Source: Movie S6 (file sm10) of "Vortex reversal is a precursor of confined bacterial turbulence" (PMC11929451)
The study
The authors confine dense suspensions of swimming Bacillus subtilis (strain 1085) in 30 µm deep cylindrical PDMS wells of varying radius, and ask how confinement size affects collective motion, using experiments, simulations and theory.

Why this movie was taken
It shows the flow over time in one well, radius 44.6 µm if it is S6. The greyscale image is the microscope view (10× objective; recordings at 50 fps for 150 s). Arrows are the bacterial velocity field from particle image velocimetry. Arrow colour gives the sign of local vorticity: yellow positive (counterclockwise), green negative (clockwise). Velocity can appear beyond the wall because of the analysis box size and smoothing. No clock is printed; S6 plays at 4× real speed. Scale bar 20 µm.

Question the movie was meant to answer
How is the bacterial flow in this well organised, which way does it rotate, and does that change over time or not?

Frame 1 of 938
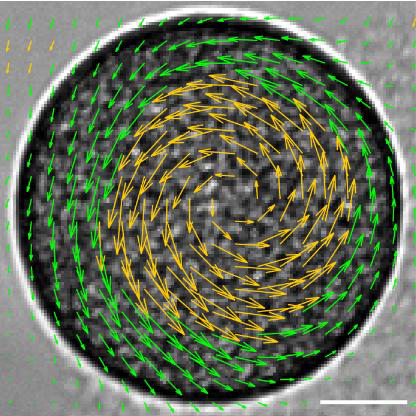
Swimming Bacillus subtilis cells are packed densely into a shallow, round PDMS well about 45 µm in radius. Each rod is driven by a bundle of rotating flagella and pushes fluid out along its body axis. Collisions and the shared flow align neighbours, so many cells move together. In unconfined dense suspensions this is known to produce short-lived, turbulent swirls tens of micrometres across; a wall of similar size can organise them by making cells and fluid follow its curve. The experiment asks what order this well imposes, and whether its direction of rotation persists or switches.

At the start, the population has already formed one well-spanning vortex turning counterclockwise, with its slow centre slightly off the middle of the well. The collective flow is fastest at intermediate radius and weakens toward the wall, probably through wall drag. That explains the vorticity map: a positive core surrounded by a negative ring, although the suspension in both circulates the same way. The ring therefore reports shear as speed falls outward, not a counter-rotating layer, and no reversed edge current is resolved. Individual rods are not resolved either, so their orientations within the flow cannot be read. One frame cannot show whether this state is stable.

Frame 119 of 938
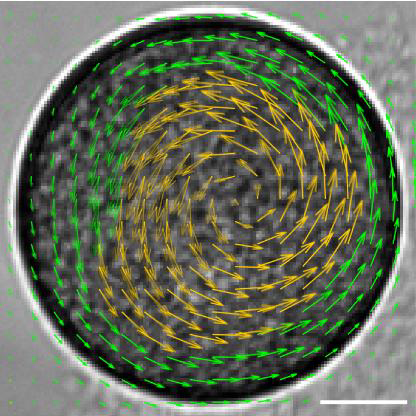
The bacteria lose their well-spanning vortex, briefly host a second swirl turning the other way, then rebuild the first without reversing overall. For roughly the first third of the interval the population keeps circulating counterclockwise while its slow centre wanders. At about 9 s, if this is S6, coherence collapses: mean flow falls to about 40% of its earlier level, the main swirl is squeezed into one half, and the stream crossing the middle curls into a small, closed clockwise swirl beside the far wall, where cells flow weakly backwards. Unlike the earlier outer ring, this negative vorticity is true counter-rotation. It lasts about a second; then the main vortex spreads back and, after a shallower dip, fills the well with the same handedness.

In dense suspensions of pusher swimmers, aligned streams are known to buckle because the cells' own flows amplify bends. Here that instability is probably strong enough to split the circulation, but the counterclockwise swirl keeps the larger share of cells and seems to realign the rest. The pair resembles the twin swirls in the study's slightly larger well, where handedness does flip, so this is probably a failed reversal; one episode cannot prove it. So direction has persisted, but strength and shape have not.

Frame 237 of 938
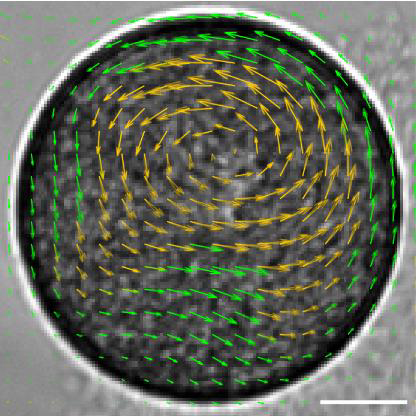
The bacteria keep circulating counterclockwise, but their vortex is distorted several times, and the last distortion is still in progress. For about the first third of the interval the population carries a strong, nearly centred swirl. Then one flank straightens and the cells beside it slow; this weak sector moves about 150° counterclockwise in two seconds, if this is S6, while the slow axis travels round opposite it. Similar, milder bouts follow. By the end flow has dropped by about a third and the axis lies well off-centre. Cells there still turn in tight, closed loops, whereas those in the other half move slowly in broad, nearly parallel streams.

In that slow half the streams undulate, veering toward the wall before turning back along it. The negative vorticity extending inward there reflects this bend and the falling speed, since the wall flow does not reverse and no second vortex closes. Probably the same bending instability is at work, and the circulating cells carry each distortion round the well with them. Repeated distortions without reversal show that, so far, handedness is sturdier than symmetry or strength.

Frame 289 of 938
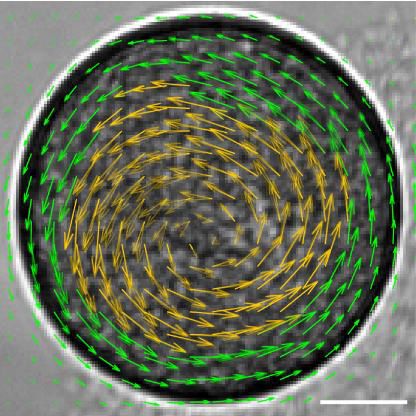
The bacteria twice recover a fast, well-filling vortex from a slow, lopsided one, always counterclockwise. The swirl's slow centre first shifts sideways while the cells beyond it still drift in broad, slow streams. The population then speeds up around a nearly central axis, but soon slows as the centre swings to the opposite side and a straight stream crosses the far half. A strong, nearly centred vortex returns and lasts to the end, changing in strength and elongation.

Fast flow thus tends to accompany a centred swirl. At this scale inertia is negligible, so collective speed should follow the cells' current alignment. Probably the rods keep swimming about equally hard, but bends make their pushes partly cancel, whereas wall-following alignment lets them add up; cells swimming across the well's depth could also lower the measured speed. Flow beside the wall keeps the same direction even at the weakest moments here, unlike in the first breakdown, so this outer circulation may carry the handedness through these milder distortions.

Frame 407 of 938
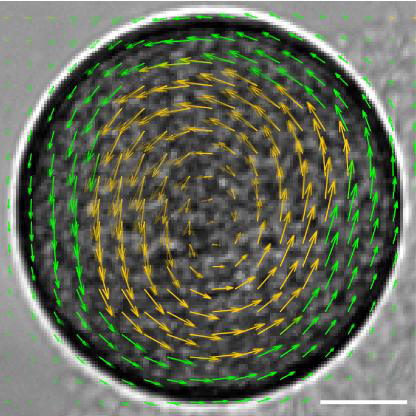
The bacteria hold a single counterclockwise vortex throughout, with no breakdown like the first, but its strength still rises and falls. For almost half the interval the population circulates fast, sometimes stretched into an oval, and early on its slow axis circles the middle in the direction the cells swim, making more than one turn in about three seconds if this is S6. That orbit is only about one spacing of the velocity map wide, but the slowest wall sector turns with it. Flow then drops by about a quarter as the axis shifts farther off-centre and cells along one flank slow near the wall, still moving the same way. A fast, central swirl returns, then weakens again, ending nearly centred.

Flow is again slower when the axis is displaced, which supports my link between centring and speed, but the slow, centred swirl at the end shows that bends cannot explain all the slowing. Probably the fraction of rods swimming with the circulation also varies, with some pointing against it, across it or through the well's depth; the velocity field cannot separate these. The quick recovery argues against progressive loss of motility, for example from oxygen depletion. Handedness again survives, consistent with the wall-following flow preserving it.

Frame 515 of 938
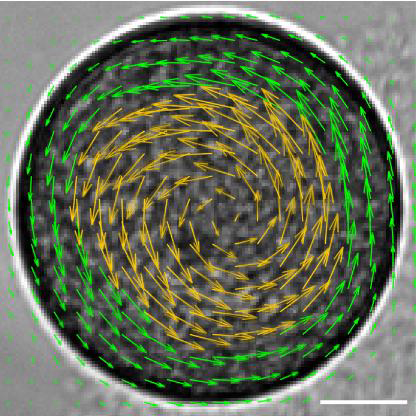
The bacteria swing between fast, well-filling circulation and near-collapse, yet still turn counterclockwise. The vortex strengthens, then shears into a diagonal stream that leaves slow cells beside one wall. Its axis next shifts far off-centre, slowing the opposite half, before a strong, central swirl returns. A long breakdown follows: for about three seconds, if this is S6, flow stays near half its earlier level or below. The core first stretches into two counterclockwise lobes with a bent stream between them; then the swirl retreats to one side, and cells in the other half drift in a stream that bends clockwise. Finally speed more than doubles within about 0.6 s, and the whole population circulates fast again.

This breakdown is as slow as the first but less disordered: no counter-swirl closes, and flow along the wall farthest from the vortex almost stalls without reversing. An outer circulation intact all the way round is therefore not what carries handedness. More likely the surviving swirl, with the wall flow on its own side, re-entrains the disturbed cells. So sudden a rebound probably reflects collective realignment rather than any change in the cells' motility.

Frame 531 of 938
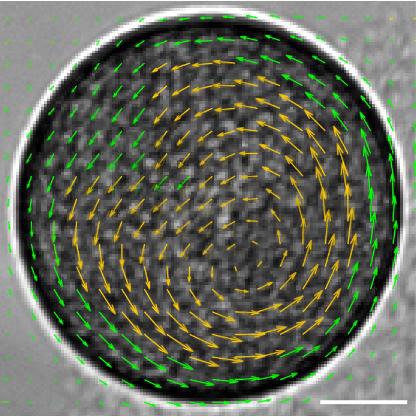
The bacteria keep a fast counterclockwise vortex for most of this interval, then lose much of their collective speed in its last third, under a second if this is S6. While still fast, the vortex becomes oval, and its long axis seems to turn counterclockwise, the same way the cells circulate. Slow cells then appear beside one wall, and this weak region also moves counterclockwise as it widens. By the end the axis has shifted to the opposite side, and the slow sector carries a nearly straight stream with negative vorticity, though no reversed flow.

This suggests that the circulation carries the distortion around the well while it grows, rather than a fixed wall defect seeding it. Bending of the aligned pusher swimmers probably starts it; the later slowing across the well suggests alignment is lost more widely. That fast swirl was therefore not a stable endpoint, but handedness again survives.

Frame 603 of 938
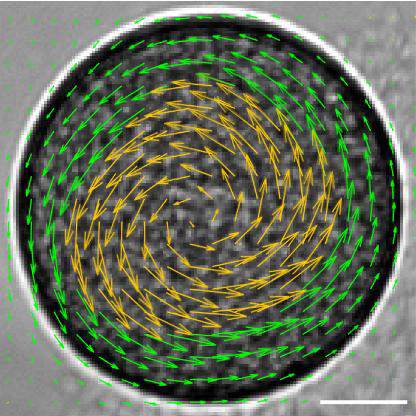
The bacteria rebuild a strong counterclockwise vortex from the lopsided state, within about two seconds if this is S6, and then survive several milder distortions without reversing. In the clearest one the axis moves away from one wall until cells there almost stall, with no backflow visible. The vortex then speeds up and rounds out while the slow zone comes to lie a quarter-turn farther counterclockwise. Further weak spells follow, before the swirl ends fast, nearly central and slightly oval.

The axis and the slow sector opposite it shift together by that quarter-turn in about 1.5 seconds without jumping, which supports my earlier idea that circulation carries a weak sector around the well; fading in one place and re-forming in another is unlikely here. The rapid recovery is probably about the time moving cells need to cross the well, long enough for the surviving swirl to sweep disturbed rods back into alignment. Swimming and alignment thus seem to keep regenerating the vortex while bending disrupts it: direction is stable, while strength and shape fluctuate.

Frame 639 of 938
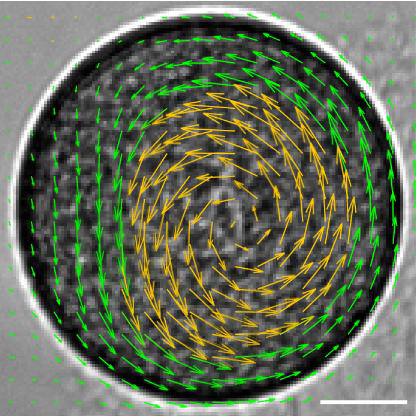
The bacteria go through two more distortions without reversing, and the second is still in progress at the end. The vortex first slows and stretches, leaving cells beside one wall drifting in a straight stream. The weak sector then travels counterclockwise through the intermediate positions to the opposite side, fading as the population speeds up. After a brief, nearly round state, the swirl again slows and stretches, with weak flow back in the earlier sector. It then regains speed off-centre, while cells a further quarter-turn or so counterclockwise almost stall, with no backflow visible.

This is an off-centre vortex precessing in the direction of circulation: the axis makes about one and a quarter turns in just over four seconds, roughly one turn in three seconds, if this is S6, and the weak wall sector stays opposite it. The rate is uneven and the path irregular while the axis is near the centre, but repeated fading and re-forming no longer looks likely. Probably stream bending displaces the axis, and the wall steers the cells back round the well. Strong flow with a displaced axis again shows that circulation needs aligned swimmers, but not symmetry.

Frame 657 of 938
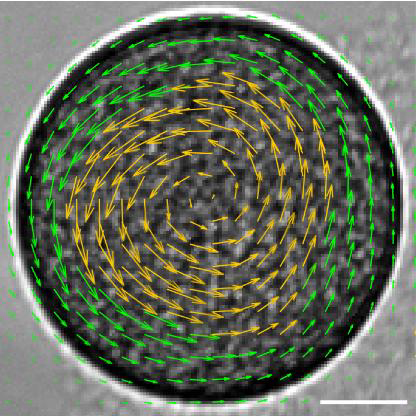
The bacteria abruptly lose collective speed and the round core of their vortex, then rebuild much of both with the same counterclockwise handedness. The fast, off-centre swirl first rounds out; flow then drops across most of the well, within about half a second if this is S6. At the weakest point the slow core is stretched into a band, beside which cells drift almost in parallel through a small patch of negative vorticity, with no closed counter-swirl. A diagonal stream strengthens there, the band shortens, and a nearly central vortex of ordinary speed re-forms in about 1.3 seconds.

Unlike in the two severe earlier breakdowns, slow circulation remains around the whole wall here, and probably guides recovery. Bending may have broken alignment in the core; such a rapid, reversible drop fits reoriented rods, including some swimming through the depth, better than exhausted ones. Before the collapse the axis and weak sector drift only slowly, but during recovery the axis swings about half a turn counterclockwise in about a second, so precession continues at a very uneven pace.

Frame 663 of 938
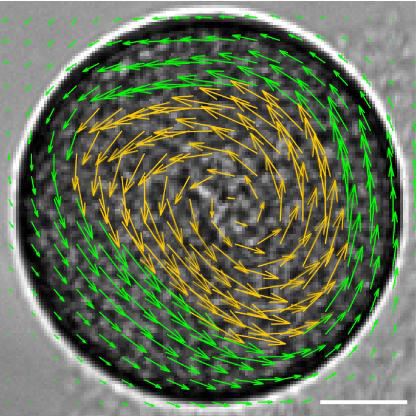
The bacteria strengthen their counterclockwise circulation while its round shape gives way to a slanted oval, within about a second if this is S6. The slow axis moves roughly 10 µm off-centre and the swirl narrows, then the axis returns part of the way as flow speeds up on both long flanks. The oval's long axis turns by about an eighth of a turn in the direction the cells circulate. The slowest wall sector, opposite the displaced axis, shifts the same way, though cells there never reverse.

This is another short stretch of precession, and shows that it can accompany rising as well as falling speed. Along one flank the streams have straightened into a fast band; negative vorticity beyond it reports speed falling toward the slow wall sector. Cells in the band are probably better aligned, so their pushes add up and drive the faster flow. In pusher suspensions such aligned bands tend to buckle, so the same alignment that rebuilt the vortex may now be distorting it.

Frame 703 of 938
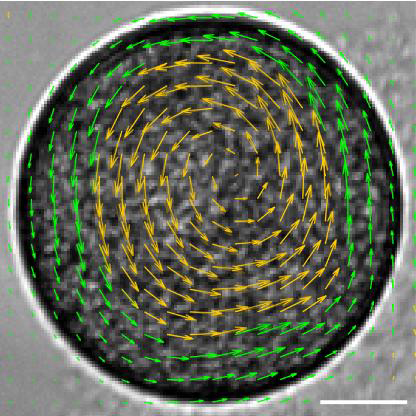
The bacteria first strengthen their counterclockwise vortex, then lose and regain much of its speed, without losing its rotational order. The slanted swirl becomes fuller and then stretches along a new axis with fast flanks. Next, flow drops across the well, most near parts of the wall, yet the vortex stays nearly central and closed. About a second later, if this is S6, it is fast again. This weakens my suggestion that the straight band would buckle and break the swirl: no such bend is resolved before the slowdown. More likely many rods lost alignment within the circulation or tipped through the depth, so their pushes no longer added up.

The recovered swirl then weakens more moderately. Its axis lies off-centre and moves about a third of a turn in the direction the cells circulate, in about a second, and the slow wall sector opposite follows. That is another bout of precession. No backflow appears, so handedness outlasts changes in both speed and position.

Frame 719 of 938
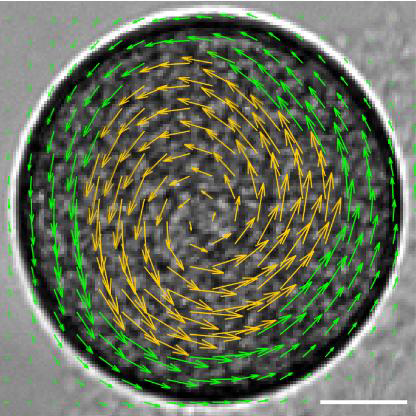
The bacteria carry a strongly displaced vortex around the well, then restore a fast, nearly central swirl, all counterclockwise. The streams in one half first slow and straighten, with a small patch of negative vorticity in their midst. About 0.3 s later, if this is S6, they peel away from the wall early, leaving cells beyond them almost stalled. The axis travels more than half a turn in the direction the cells circulate, in about 1.3 seconds, and the weak sector opposite keeps pace. Flow then strengthens, first as an elongated swirl, before the axis settles near the centre.

The continuous path again argues against repeated fading and re-forming, and the pace, about two seconds per turn, is quicker than my earlier estimate. This time a bend does precede the stall, as expected if buckling of aligned pushers triggers it. The surviving swirl probably sweeps the stalled rods back into alignment as it passes, restoring speed without any change in motility.

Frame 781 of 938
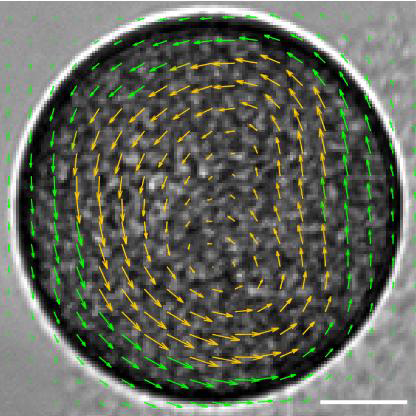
The bacteria first intensify their counterclockwise vortex, then lose and regain much of their speed, and finally slow again across the whole well, all without reversing. After the first slowdown, the fast swirl shears into a diagonal oval and leaves a weak sector beside one wall. That sector lingers for about a second, if this is S6, then moves counterclockwise past the neighbouring wall to the far side, more than half a turn in about three seconds, with the displaced axis opposite it: precession again, after a pause.

The last slowdown has another form. The core widens into a nearly stagnant, elongated band roughly 35 µm long, while cells still circulate slowly all round the wall, with no counter-swirl or stalled sector. Probably rods in the core have lost alignment, some perhaps tipping through the depth, so their pushes cancel, while the wall keeps outer cells aligned. That outer flow may preserve handedness here, unlike in the two severe earlier breakdowns. Falling motility cannot be excluded until speed recovers, though earlier rebounds make it unlikely.

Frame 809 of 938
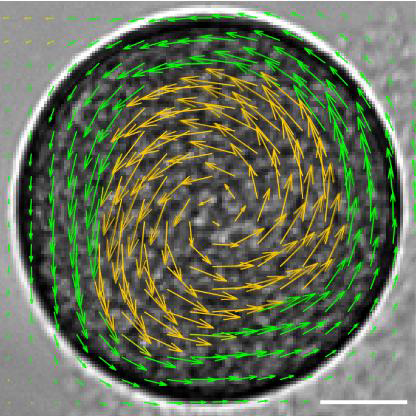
The bacteria rebuild a fast counterclockwise vortex, weaken moderately, then strengthen again without reversing. The stagnant core first contracts to a compact axis while flow speeds up on one flank; cells beside the opposite wall lag, but the whole well circulates fast within about 1.5 seconds, if this is S6. This rebound makes failing motility an unlikely cause of the preceding slowdown. More likely, the circulating outer cells drew misaligned rods in the core back into line, so their pushes added up again.

The displaced axis then precesses most of a turn counterclockwise in about two seconds, while flow stays strong. The slowdown that follows is shallower: the core stretches and cells along one flank form a nearly straight stream, yet the vortex stays closed and no sector stalls. Less than a second later the population has a compact, near-central axis again, with speed rising steeply away from it. Stream bending probably began to distort the swirl here, but realignment caught up before order was lost. Straight flanks therefore do not always lead to breakdown.

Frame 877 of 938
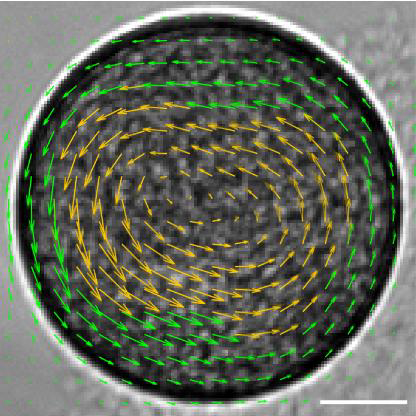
The bacteria lose and regain much of their collective speed, then lose it again, always counterclockwise. First a broad, straight stream crosses one side, with negative vorticity reaching inward, and flow drops by over a third within about 0.6 s if this is S6; yet the swirl closes up and over the next four seconds becomes fast and compact. So a straight flank need not end in lasting breakdown. Within two more seconds flow drops across the well while the vortex stays round and nearly central, so no visible bend accounts for the loss. Probably many rods turned out of line with the circulation or tipped through the depth.

After a partial recovery with a displaced axis, the population again circulates near full speed around a central one, then loses over a third of that speed in about a second. The core ends as a slow band roughly 25 µm long. Unlike the earlier stagnant core, this one has a fast stream along one flank, while cells along the opposite wall drift slowly without backflow. That stream and the closed outer flow probably preserve handedness, now through about 140 seconds of fluctuating alignment if this is S6.

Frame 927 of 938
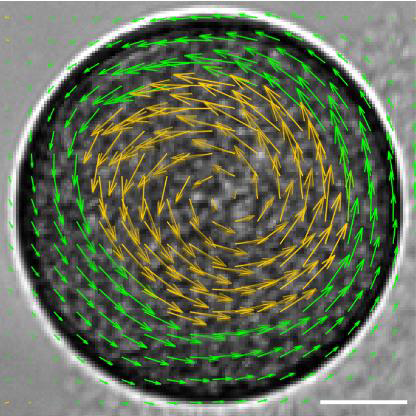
The bacteria rebuild a faster counterclockwise vortex, distort it twice, and restore it without reversing. The slow core contracts as flow strengthens within about a second, if this is S6, making lasting motility loss an unlikely cause of the last slowdown. A first distortion displaces the axis and slows the flow briefly. In the second, larger one a straight stream leaves the opposite wall early, with negative vorticity inward and slow cells beyond it. Probably the aligned pushers have buckled again. Within about two seconds of that, the surviving swirl fills the well with fast flow, its axis near the centre and one wall sector still slower.

Between these states the axis is carried counterclockwise almost continuously, a little over one turn in five seconds, and stays about 8–12 µm off-centre through the second distortion, with the weak wall sector opposite. This is sustained precession, slower than before. Over nearly the whole recording, then, swimming, alignment and wall guidance keep regenerating one vortex: handedness holds while speed, shape and position fluctuate. One well cannot show whether counterclockwise is preferred or was set by chance at the start.

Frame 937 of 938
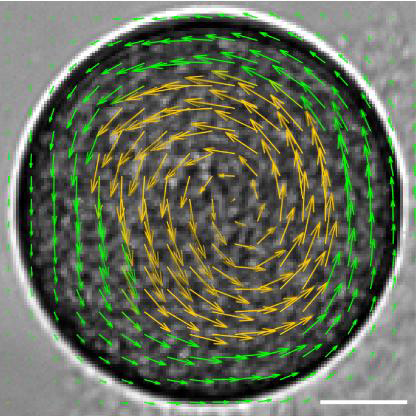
The bacteria end the recording in a single fast vortex, still counterclockwise, with no breakdown or backflow in this last stretch (about 1.6 seconds if this is S6). The slow core stays within roughly 6 µm of the well's centre yet appears to circle it in the direction the cells swim, covering most of a turn. Its orbit is only about one spacing of the velocity map, so the path is approximate. The apparent pace is faster than my three-second estimate, and flow stays strong around the axis, so precession probably does not need a stalled wall sector.

At the end, streams on one flank have straightened and negative vorticity reaches inward there, perhaps because aligned pushers are bending again; whether disruption follows is unseen. Across the movie, then, wall guidance and alignment sustain one vortex of constant handedness, while its speed, shape and axis keep fluctuating.

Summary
Dense *B. subtilis* swimmers align through collisions and shared flow, and the round wall probably bends their streams into one well-spanning vortex. The vortex is already counterclockwise at the start and still is at the end, about 150 s later if this is S6 (about 0.16 s per frame). Its speed, shape and axis fluctuate throughout. The most disordered moment comes at about 9 s, when flow falls to about 40%, the swirl retreats to one half, and a small clockwise counter-swirl closes beside the far wall for about a second. An equally slow but less disordered breakdown lasts from about 78 to 81 s and nearly stalls flow along one wall; speed then doubles in under a second. Near 104 s and 125 s the core is almost stagnant while wall flow continues, and speed returns within about 1.5 s. Whenever the axis is off-centre it tends to travel round the well the way the cells swim. Bending of aligned pushers probably starts many distortions, and realignment by the surviving circulation probably repairs them. Such rapid recoveries, with no lasting decline in flow, argue against motility loss.

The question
The movie answers this clearly for large-scale flow in this well: the bacteria form one counterclockwise vortex with a slow core, fastest flow about halfway or a little farther out, and slower flow near the wall. Frames 1, 657 and 937 show it ordered; frame 781 shows the same direction at low speed. The net circulation stays counterclockwise in every frame sampled (every 0.3 s), even around frames 57 and 495, whereas in the study's slightly larger well it flips sign. So direction persists while strength, symmetry and axis position vary. The negative outer ring mainly reports falling speed, not opposite circulation; only the brief counter-swirl of frames 55 to 61 is true reversed flow. A thin reversed edge layer could escape the velocity map, and one well cannot show why counterclockwise was chosen.

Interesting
1. The vortex axis precesses with the circulation throughout the movie: it moves counterclockwise in nearly four of five 0.3 s steps, and the weak wall sector opposite it turns the same way. Sustained bouts take roughly two to five seconds per turn (frames 613 to 639, 705 to 713, 885 to 917). Confidence is high for the sense, moderate for the rate. It may be an early form of the instability that breaks up single vortices in larger wells; tracking the axis at 50 fps across radii would test that.

2. Flow is usually slower when the axis is displaced, yet the population sometimes slows while its vortex stays round and central (frames 683 and 853), so in-plane bending may not be the only cause. Rods may misalign or tip through the depth. The slowing is clear, the cause uncertain; sparse fluorescent labelling with imaging at several depths, or shallower wells, could separate these.

3. Handedness survives even a brief counter-swirl with reversed flow along part of the wall (frames 55 to 61), probably a failed reversal, so the larger remaining swirl may carry directional memory. Confidence is high for persistence, low for mechanism. A built-in bias is possible: swarming *Enterobacter* in microwells on agar turn clockwise about 85% of the time, which its authors ascribe to flagellar handedness (PMC8112864). Briefly stopping motility, for example by light or oxygen control, and recording direction on restart in many wells would test memory against bias.

